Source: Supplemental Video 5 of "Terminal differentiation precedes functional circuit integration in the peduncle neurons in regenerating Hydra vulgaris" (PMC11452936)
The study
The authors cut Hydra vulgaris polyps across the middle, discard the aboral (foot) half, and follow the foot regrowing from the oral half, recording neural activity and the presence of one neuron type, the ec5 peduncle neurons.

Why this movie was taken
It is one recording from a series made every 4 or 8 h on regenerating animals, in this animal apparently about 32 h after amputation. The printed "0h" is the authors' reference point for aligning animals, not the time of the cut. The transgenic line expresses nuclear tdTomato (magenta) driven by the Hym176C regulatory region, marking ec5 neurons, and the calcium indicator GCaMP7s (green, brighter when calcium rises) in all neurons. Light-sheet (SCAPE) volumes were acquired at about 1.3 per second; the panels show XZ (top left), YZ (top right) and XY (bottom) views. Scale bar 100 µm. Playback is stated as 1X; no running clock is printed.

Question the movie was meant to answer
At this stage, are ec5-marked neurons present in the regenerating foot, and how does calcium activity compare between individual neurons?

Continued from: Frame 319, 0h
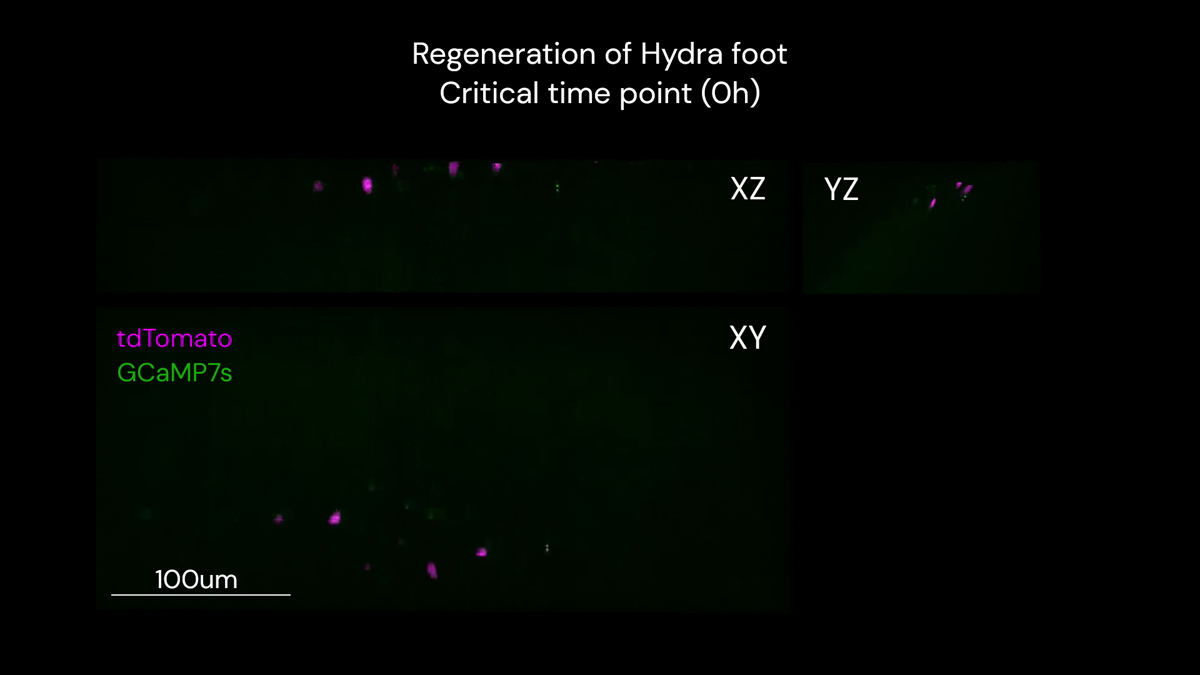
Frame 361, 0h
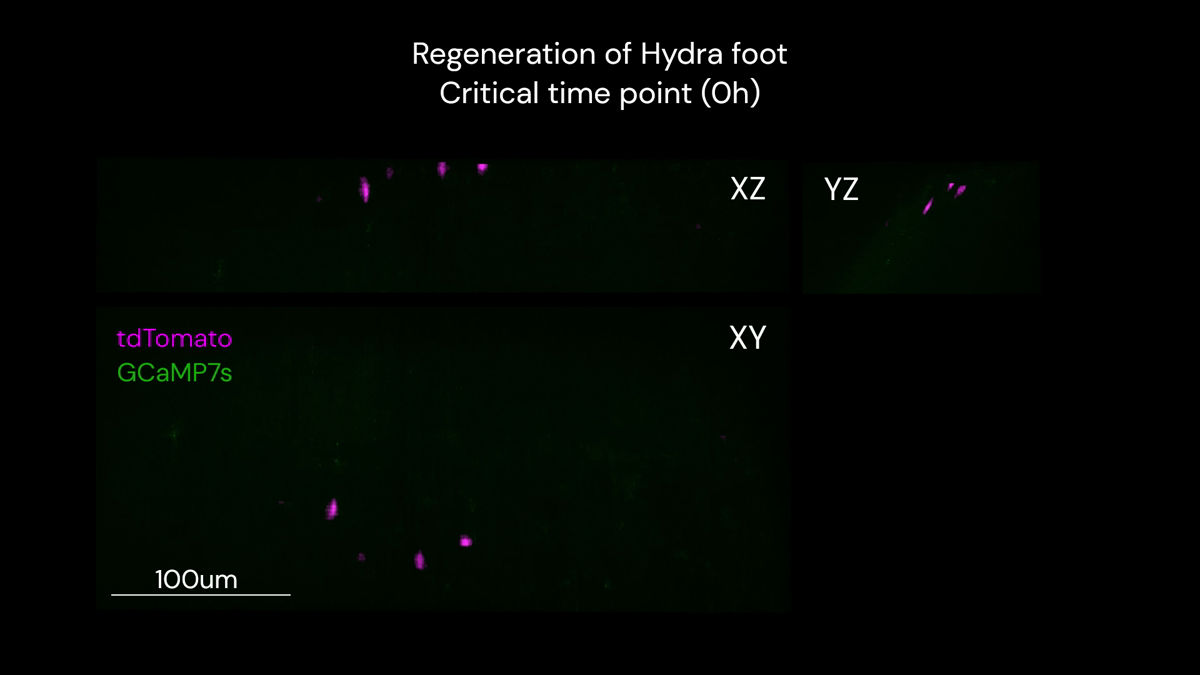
The net produced a weak, localised calcium rise while the tissue switched from lengthening to slow shortening. Midway, an unmarked cell or neurite more than 90 µm beyond the far-end bright ec5 nucleus brightened abruptly, and faint patches beside the row strengthened soon after. All then faded. This cell lies deeper than the familiar far spot and over 40 µm from it, so it is probably a different neuron. The nuclei made one small jump of about 1 µm as the patches beside the row rose, a weak echo of the earlier pairing. The well-marked ec5 neurons gave no clear response, again suggesting incomplete coupling, weak responses or low indicator expression. Because other cells entered or left view at the same time, sampling may contribute.

The row lost about 9% of its length, beginning before the calcium rise and moving most after it faded, so slow muscle tone, relaxation or bending fits better than a contraction burst. The faint far-end nucleus sank and nearly vanished, while a faint deeper one appeared some 155 µm beyond the brighter middle nucleus, perhaps the distant ec5 cell returning. The paired dots brightened briefly, then disappeared without any nucleus, as noise or a passing particle would.

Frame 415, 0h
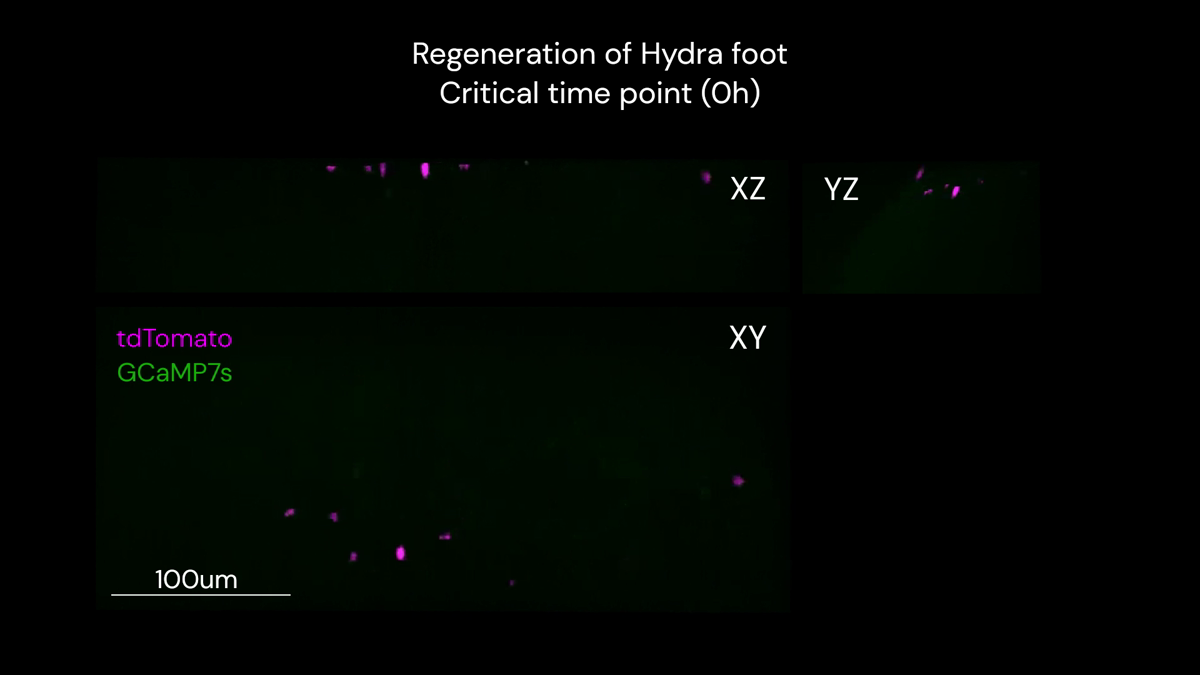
The net gave one brief, weak calcium rise with a twitch, then fell silent while the tissue shortened. Early on, GCaMP7s patches appeared abruptly about 18-36 µm to the side of the middle pair, probably in unmarked cells or neurites. In the same volume the nuclei, which had been drifting one way, jumped 2-3 µm the other way, as in the earlier volleys. Shortening then paused for about 5 s and resumed as the signal disappeared. The brightest ec5 nuclei showed no clear response. The pale patch where a far-end nucleus later became clear carried both signals about equally, so it was probably that nucleus dimly sampled and is no evidence that it joined.

The row lost about 16% of its length overall. The bright far-end nucleus rose about 13 µm to the middle pair's depth; such levelling alone would lengthen the row in this view, so genuine shortening now looks likelier than tilting, although bending could contribute. Because the one volley interrupted it, slow recovery of the tissue between contractions explains it better than neural drive.

The distant nucleus became clear, probably after rising about 30 µm. Another ec5 nucleus showed briefly at the upper edge close to where the strongest cell had left, then vanished, so it may be that cell.

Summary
About 32 h after amputation, regenerating Hydra tissue already holds ec5 neurons within a nerve net spread through contractile epithelium. At 1.3 volumes per second the recording covers a little under two minutes. About six tdTomato-marked nuclei were visible at first and about ten later; reporter synthesis is too slow for this, so tissue motion exposed existing cells.

Activity came in two main periods. In the first half-minute, GCaMP7s beside the strongest ec5 neuron spiked about every 2-4 s, ending in a volley that also lit unmarked cells over more than 200 µm. After some 18 s of near silence, three volleys followed within about 10 s, including the strongest neuron, at least once the distant one and probably a faint neighbour. One weak rise came near the end.

Abrupt calcium rises came with small twitches of the whole row, 1-15 µm, in the same or next volume. Some later twitches, about 3 s apart, had no visible calcium rise. Between the two periods the tissue drifted smoothly back and the row shortened by about a quarter; with the volleys it lengthened again. Tilting and bending contributed, and the strongest neuron eventually left the volume.

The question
Ec5-marked neurons are clearly present: tdTomato nuclei are visible in every frame. They are far fewer than the dozens in the authors' recording of an uninjured foot, and whether they already lie in a peduncle cannot be judged from these views.

The calcium comparison is only partly answered. Marked cells did not respond alike: the strongest neuron took part in nearly every spike while in view, the distant and far-end ones once, clearly or faintly, and the well-marked middle pair never clearly. Yet onsets, where they could be timed, fell in the same volume across marked and unmarked cells. The picture is therefore shared timing with uneven participation, weaker than the field-wide flashes of an uninjured foot. Incomplete coupling would explain it, but so would uneven indicator expression or sampling, and intact ec5 neurons that fire together also differ in response size (PMC8144215). At 1.3 volumes per second, lags under about a second are invisible. Sudden changes in diffuse haze follow the video encoding and say nothing about calcium.

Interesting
1. Calcium spikes and tissue twitches are paired. Nine well-timed rises each had an unusually abrupt movement in the same or next volume, more than any time-shifted pairing gave, while fast smooth drift came without calcium. The regenerating net may already drive muscle in rhythmic pulses, as ec5 neurons do in intact polyps (PMC8144215), before all ec5 cells are visibly recruited. Confidence is moderate for the pairing, low for ec5 as the driver, since motion can change sampling and unmarked cells fire too. Test with faster imaging of neurons and epithelial muscle together, and by ablating or silencing ec5 cells.

2. The row shortened smoothly by about a quarter in neural silence and lengthened during volleys. It may run across the contracting fibres, so that contraction stretches it and relaxation narrows it. Confidence is low, because the body axis is not shown and bending contributes. Test with three-dimensional strain tracking that keeps the axis in view.

3. One middle ec5 signal resolved into adjacent nuclei or lobes. These could be sisters from a precursor's final division, favouring new differentiation over identity change. Confidence is low, since proximity may be chance or the nucleus lobed. Test with EdU labelling from amputation and lineage tracing of interstitial cells and pre-existing neurons.

